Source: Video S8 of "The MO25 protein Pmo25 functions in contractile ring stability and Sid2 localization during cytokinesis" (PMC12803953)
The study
The authors examine what the MO25-family protein Pmo25 does in cytokinesis of the rod-shaped fission yeast Schizosaccharomyces pombe, using mutants, protein-binding tests and live fluorescence microscopy. One protein of interest is Sid2, an NDR kinase of the Septation Initiation Network, a signalling pathway that controls division.

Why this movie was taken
To follow the two proteins together in the same living cells. The strain (JW10302) carries both Sid2-mEGFP and Pmo25-tdTomato and is not described as a mutant; cells were grown at 25°C for about 48 h before imaging. Four panels show one field: DIC (top left; cell outlines and septa), Sid2-mEGFP (top right, green), Pmo25-tdTomato (bottom left, red) and merge (bottom right; overlap looks yellow to orange). Fluorescence is a maximum projection of 9 Z slices 0.8 µm apart. Frames are 1.5 min apart, so 21 frames span about 30 min. No clock or scale bar is visible in the frames seen. Earlier work placed both proteins at spindle pole bodies (SPBs, the yeast centrosome equivalents) and the division site.

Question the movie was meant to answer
Where and when is each protein seen as cells divide, and how do the two patterns compare in space and time?

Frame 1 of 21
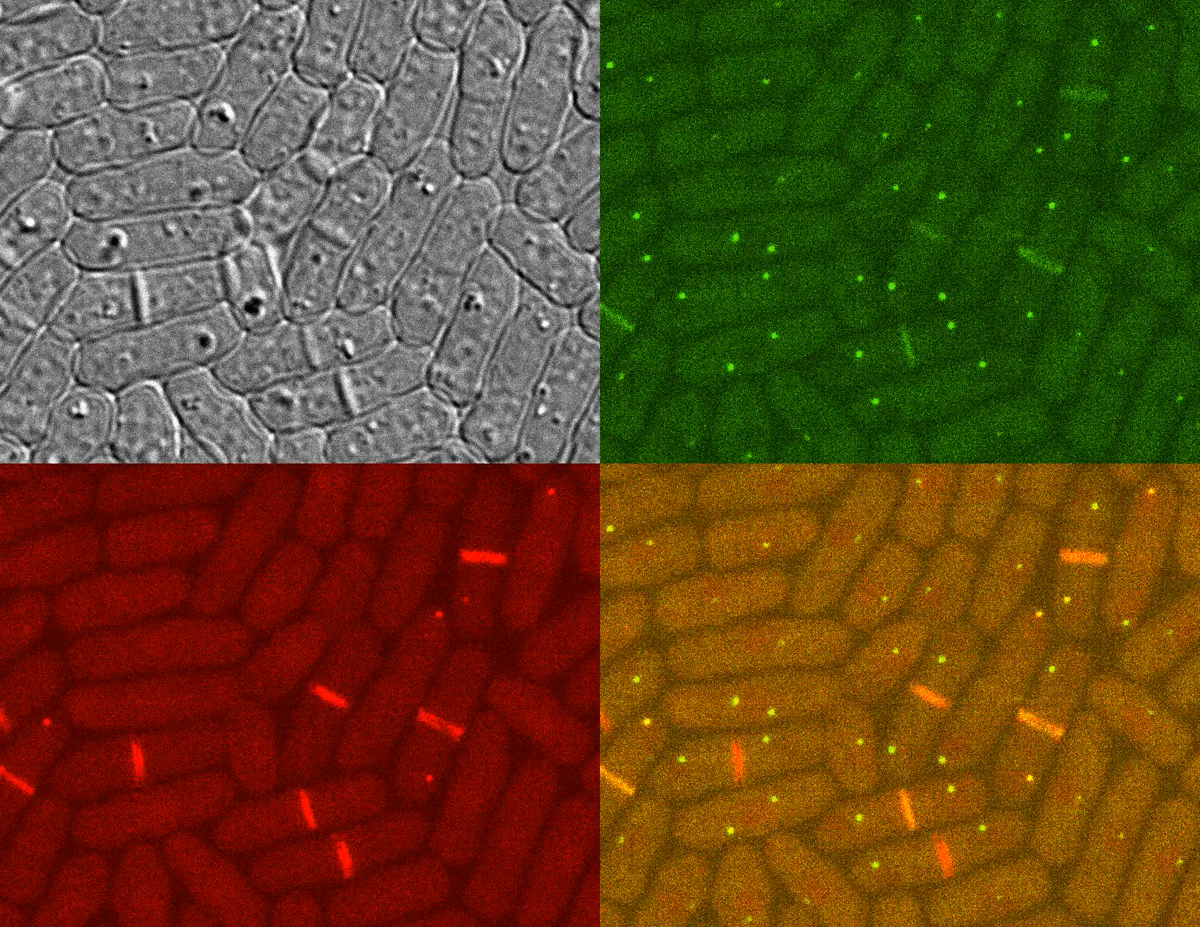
Fission yeast divide by constricting an actomyosin ring while building a septum behind it. The Septation Initiation Network, anchored at the SPBs, times these steps: its terminal kinase Sid2 is known to appear at the division site late in mitosis and to leave before separation (PMC6446504). Pmo25 belongs to the MO25 family, whose members support the activity of partner kinases. With both proteins tagged in the same cells, the movie can show whether they arrive and leave together.

The population is unsynchronised, so this frame samples several stages. Sid2 marks SPBs in many cells, including ones without a division-site signal, whereas Pmo25 is mostly diffuse and is at few SPBs. Two long cells on the left already have two separate Sid2-marked SPBs near mid-cell, as in earlier mitosis, without Pmo25 at either. Two elongated cells near the upper right, probably in late anaphase, carry Sid2 toward both ends but Pmo25 at only one, with no band at mid-cell yet. Two others have both proteins across the middle, Sid2 at both SPBs and Pmo25 detectable at just one, so Pmo25's SPB association looks asymmetric.

Pmo25 forms strong bands at division sites, while Sid2 is fainter there. Two cells with distinct septa keep Pmo25 but have little or no detectable Sid2, suggesting that Pmo25 stays longer, although the weaker Sid2 signal could hide a remnant. Following individual cells will test that order.

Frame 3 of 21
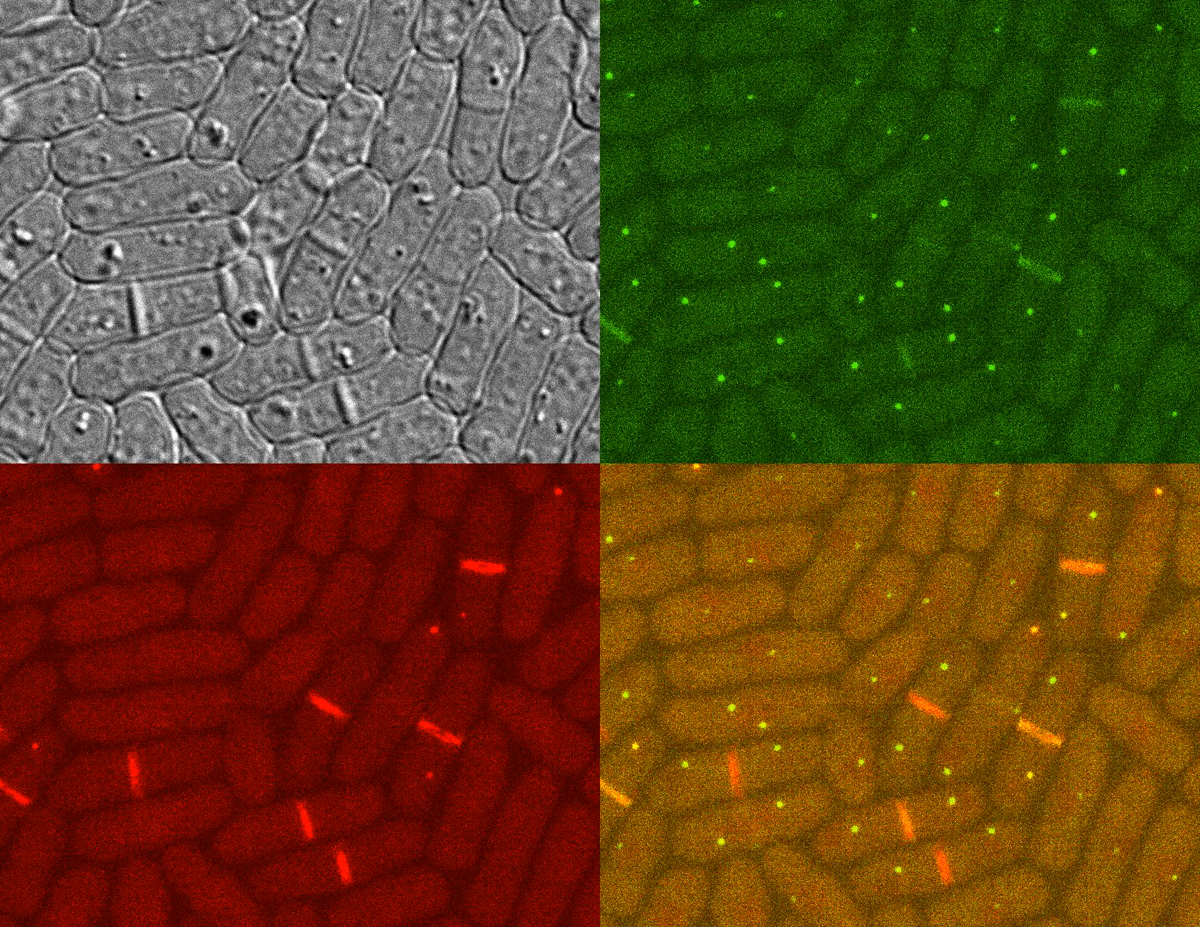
Sid2 is leaving the division site while Pmo25 stays, supporting the order suggested by the first frame. In the central septating cell, the already faint Sid2 band falls by more than half within 3 min to a short trace near background. In the septating cell below it, Sid2 falls by about 40% but still forms a clear band. Both keep strong Pmo25 bands and Sid2 at their SPBs. Sid2 does not weaken in a neighbouring cell's band, so bleaching is unlikely to explain the loss. Sid2 is probably unloading locally from the division site as septation progresses, while Pmo25 is retained, perhaps for later steps toward cell separation.

The two elongated anaphase cells may show the opposite transition. A very faint Sid2 line now crosses the middle of each, with no comparable Pmo25 band yet. Their SPBs are close to their widest spacing, still moving slightly apart in the upper cell and just starting to come back in the middle one, so Sid2 may arrive around the end of spindle elongation. These lines are near background and need confirmation. Pmo25 remains at only one SPB in each cell, so its asymmetry persists. In other work, network activity likewise becomes restricted to one SPB in anaphase (PMC3708865).

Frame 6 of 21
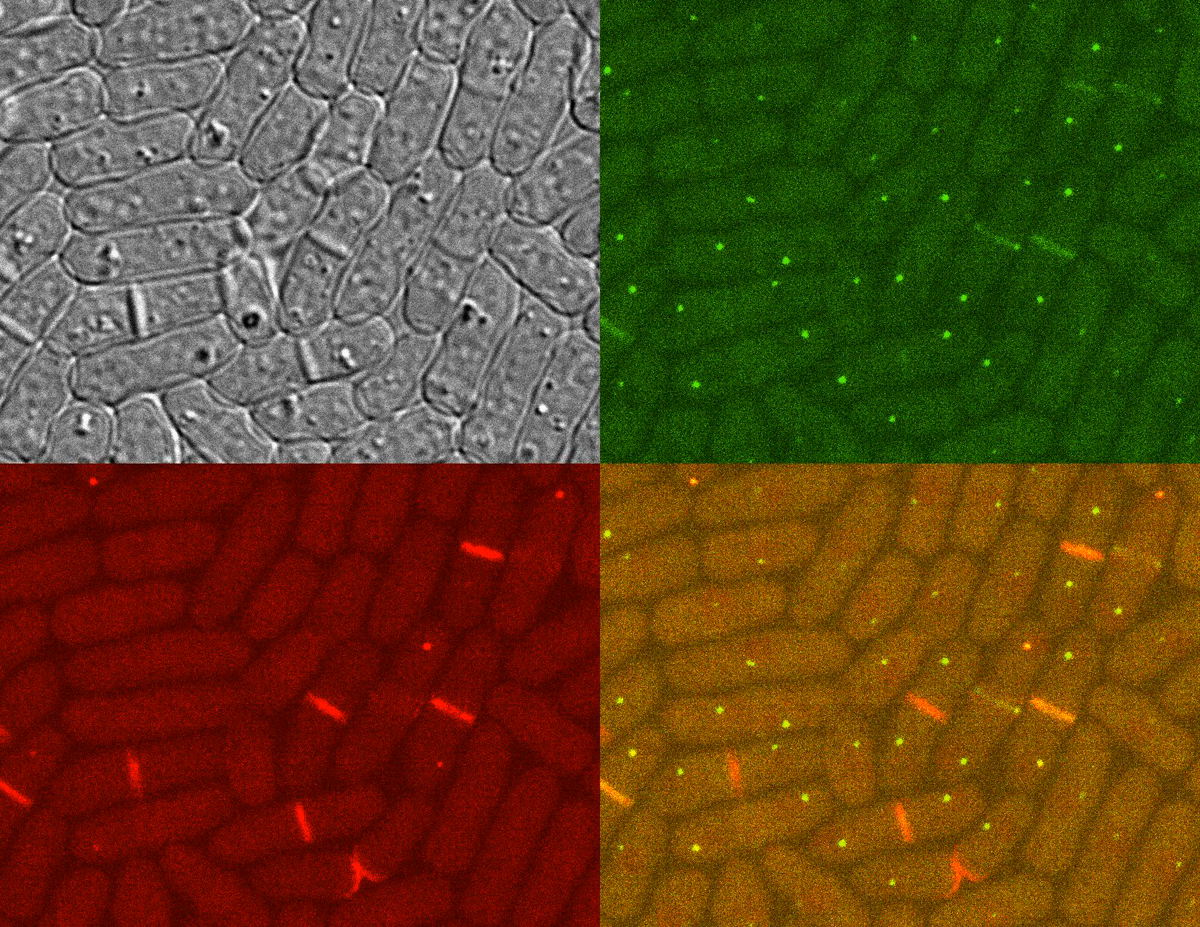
One septating cell has now separated into two daughters, and Pmo25 stayed at the division site throughout. Within a single 1.5 min interval, the straight septum in the lowest septating cell disappears, the daughters' facing ends round up, and the Pmo25 band opens into a forked shape, probably because Pmo25 remains on both new ends. Sid2 is undetectable there. The abruptness fits turgor pressure bulging the ends once wall-digesting enzymes have weakened the septum edge, as known from other work.

The two anaphase cells are now leaving anaphase: their Sid2-marked SPBs, after reaching the widest spacing, move back toward mid-cell by about a fifth. This fits spindle disassembly, as known from other work, although the spindle is unlabelled. Their mid-cell Sid2 lines become clear over the same minutes, supporting the earlier tentative reading. Pmo25 is at most a faint haze there, so Sid2 probably arrives first, or Pmo25 begins below detection.

Where Sid2 is leaving, it retreats inward. In the septating cell above the new daughters it shrinks to a short weak patch at mid-septum, and in the upper septating cell it weakens and starts to shorten, while both Pmo25 bands still span the cell. Sid2 may be following the closing septum edge, but neither the ring nor the membrane is labelled. In the upper cell, Pmo25's weak SPB spot fades to a trace although Sid2 remains at that SPB, so Pmo25 leaves the SPB before it leaves the division site.

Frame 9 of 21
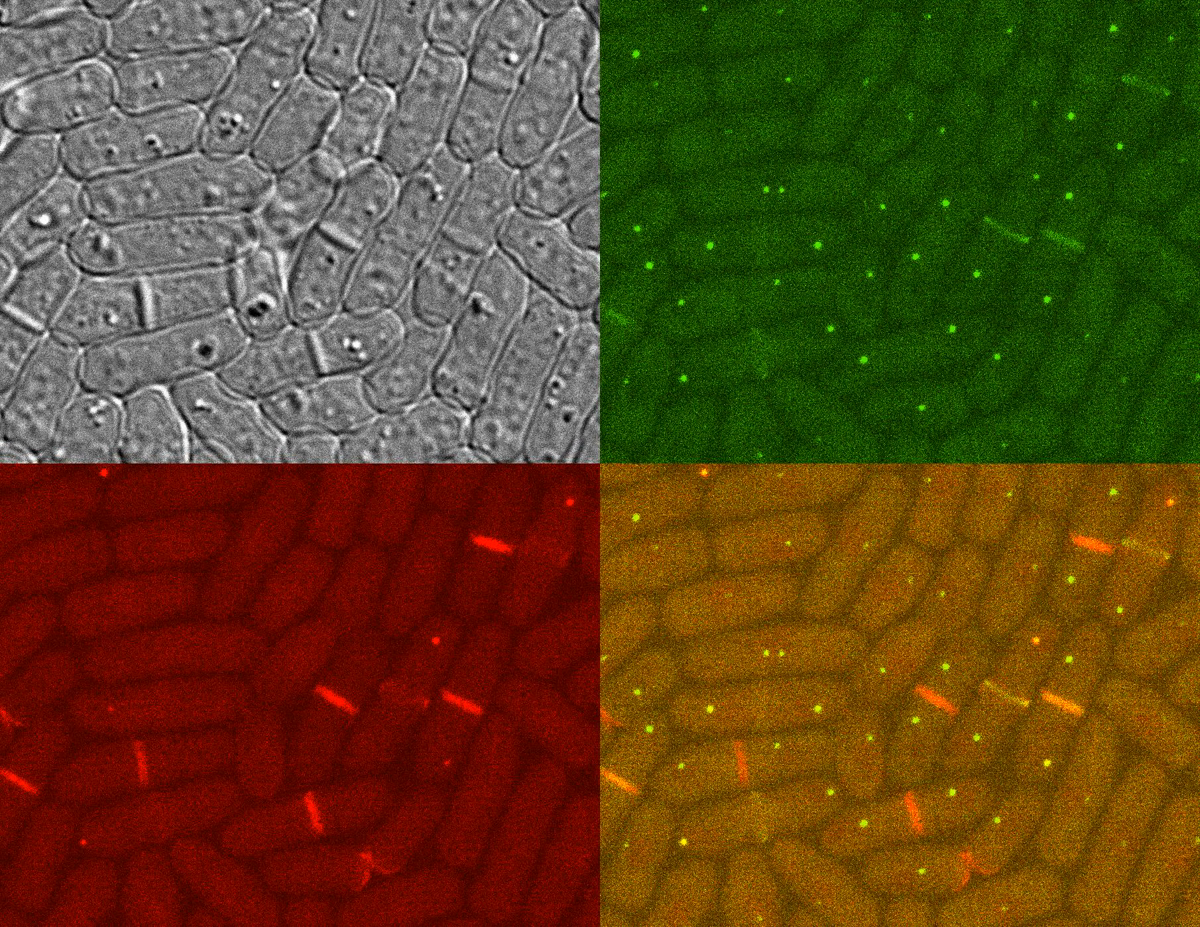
A second separation occurs, at the left edge: between 7.5 and 9 min the straight boundary opens, the facing ends round, and the Pmo25 band there soon forks, again without Sid2. On the first pair's new ends Pmo25 dims, so it disperses after separation.

Three cells show the early part of the sequence. In one long cell on the left, the single Sid2-marked SPB signal resolves into two neighbouring spots, consistent with spindle formation; Pmo25 is undetectable there. In the cell just below, the SPBs move more than half again as far apart, as in anaphase spindle elongation, and Pmo25 appears weakly at only one. In a third, SPBs near the cell ends move farther apart, Pmo25 strengthens at one, and faint Sid2 appears at mid-cell without a Pmo25 band. Asymmetric SPB loading of Pmo25 therefore seems to begin during anaphase, before either protein clearly reaches the division site.

The two more advanced cells, whose SPBs have already come back toward mid-cell, gain broad, faint Pmo25 across their Sid2 lines, with brighter edges, supporting Sid2-first arrival. Pmo25 may load onto cortex or membrane around the ring. Sid2's own lines also have brighter ends, so a ring seen side-on could contribute.

In the upper septating cell, Sid2 shortens to a central patch and then becomes undetectable, while the Pmo25 band still spans the cell.

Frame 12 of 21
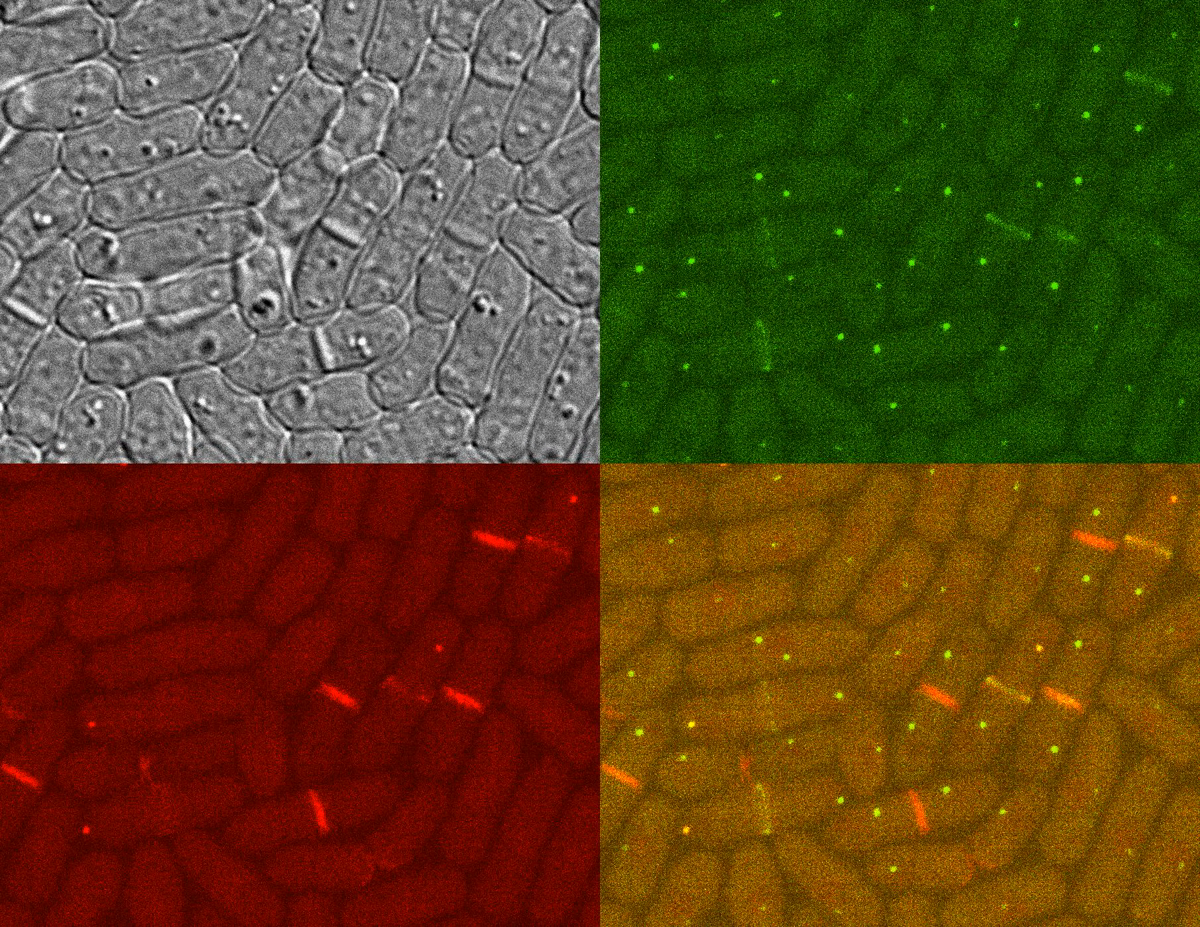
A third pair of daughters has separated, while Sid2 is leaving older division sites and arriving at new ones. In the septating cell at left, the straight septum disappears within one 1.5 min interval, and Pmo25 drops to a small forked remnant, with no detectable Sid2. Pmo25 thus again persists until separation and then disperses, and its signal on the earlier pairs' new ends has nearly gone.

In the right-hand septating cell, Pmo25's SPB spot disappears abruptly at about 15 min, while Sid2 still spans most of the septum. Sid2 then contracts to about half the width of the Pmo25 band, which stays strong. The left-edge septating cell shows the same inward retreat, its Sid2 reduced to a faint central spot after Pmo25 had already left its visible SPB. Both repeat the earlier exit order: Pmo25 leaves the SPB before Sid2 finishes leaving the division site.

The anaphase cell at left strengthens Pmo25 at one SPB and gains a very faint Sid2 line at mid-cell, without Pmo25, while its SPBs are still moving apart, so Sid2 arrives here before spindle elongation ends. Below it, Sid2 sharpens as the SPBs stop separating, and only a faint Pmo25 haze appears; a more advanced cell's haze becomes a distinct line, so Pmo25 probably builds up gradually. In the early mitotic cell, SPB spacing roughly doubles without detectable Pmo25, suggesting that SPB separation alone does not recruit it.

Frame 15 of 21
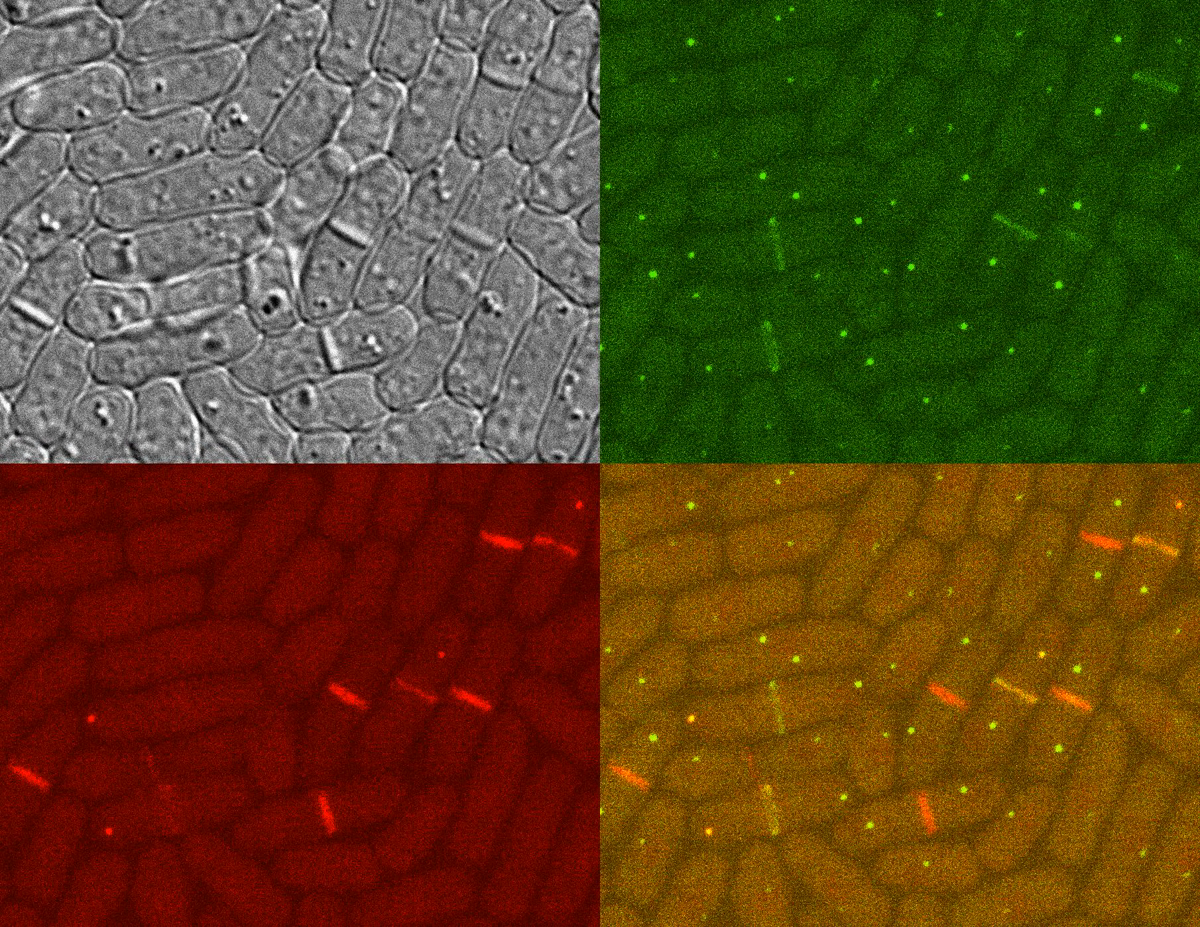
Sid2 and Pmo25 now share the division site in the two more advanced cells, because Pmo25 keeps building on the Sid2 lines already there. In the upper of these cells, Pmo25 fills in from brighter edges to an almost continuous line; in the middle one, it sharpens from a patchy haze. Both proteins still span the full cell width, so this is probably loading along the division-site membrane rather than concentration by a shrinking ring. A faint septum is now detectable in DIC across the upper cell and is beginning to show in the middle one, so Pmo25 builds up as the septum starts to form. Pmo25's single SPB spot persists in both cells.

The two left cells lag behind and are now at different steps. In the upper, the SPBs still move apart and Sid2 strengthens at mid-cell while Pmo25 remains only at one SPB. In the lower, the SPBs have begun to move back toward mid-cell, by about a tenth, as expected once the spindle disassembles; Pmo25 at its division site is barely above background. Sid2 therefore leads by several minutes.

At the right-hand septum, Sid2 narrows to a short, weak central patch while Pmo25 stays strong across the cell. Pmo25 on the recently separated daughters fades to a faint remnant, consistent with release after separation. The early mitotic cell's SPBs move slightly farther apart, and in a cell at the upper edge a single Sid2-marked SPB splits into two; neither has detectable Pmo25.

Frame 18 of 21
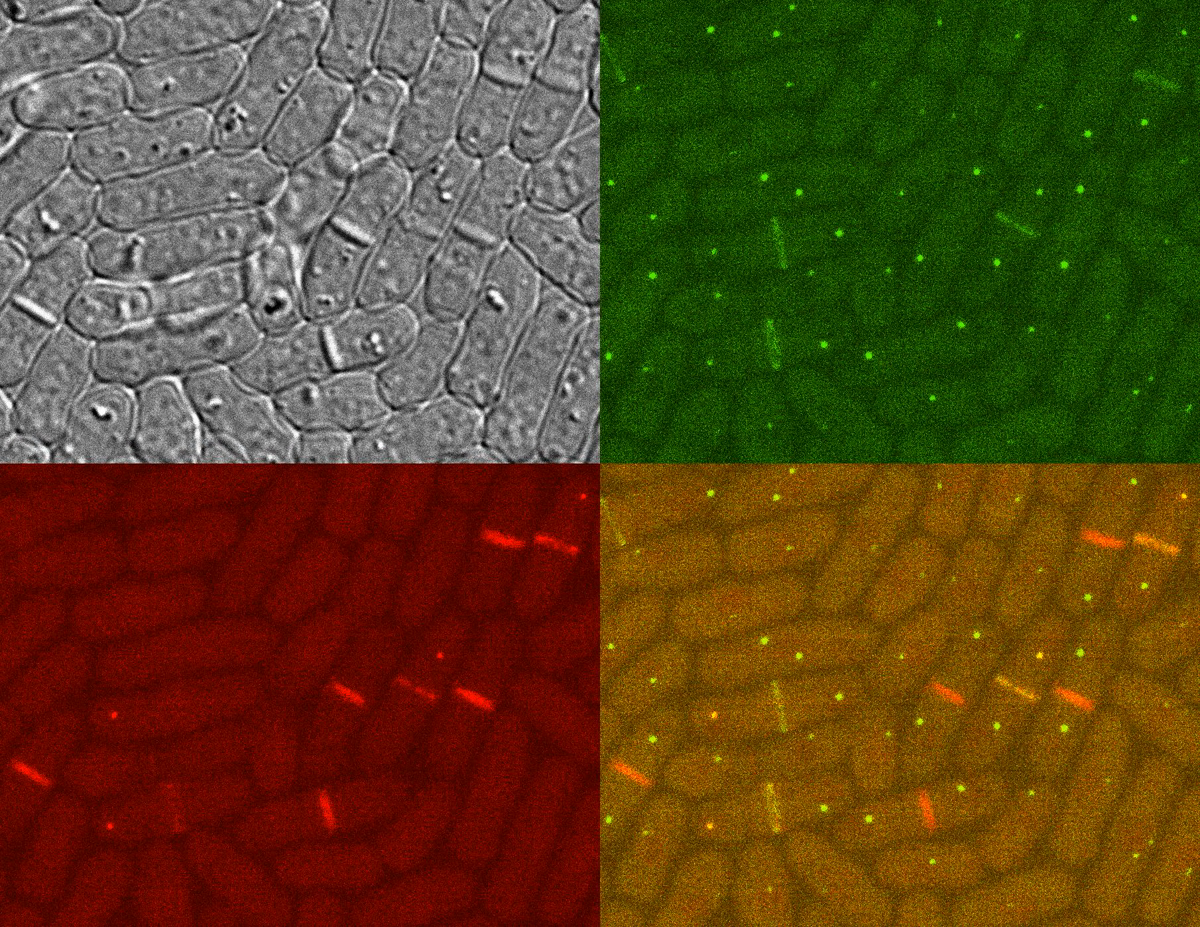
The upper left-hand cell now appears to leave anaphase: after reaching their widest spacing, its Sid2-marked SPBs move back toward mid-cell, closing by about a quarter. The lower cell, which began this earlier, closes further. This fits spindle disassembly, as known from other work, although the spindle is unlabelled. Sid2 stays strong at both division sites. Pmo25 becomes a faint line in the lower cell but remains only at one SPB in the upper, so its band probably builds after spindle breakdown begins.

In the two more advanced cells, the septa that were just emerging become more distinct in DIC where both proteins overlap, with Pmo25 still at one SPB. Their shared period therefore probably spans early septum formation.

At the right-hand septum, Sid2's central patch disappears while Pmo25 stays strong across the cell. A cell at the upper left edge gains a Sid2 line without Pmo25 as its visible SPB moves outward, again Sid2 first. The early mitotic cell's SPB spacing is unchanged, as in metaphase before spindle elongation. In the upper-edge cell that has just entered mitosis, the SPBs move apart to nearly the same spacing, still without Pmo25.

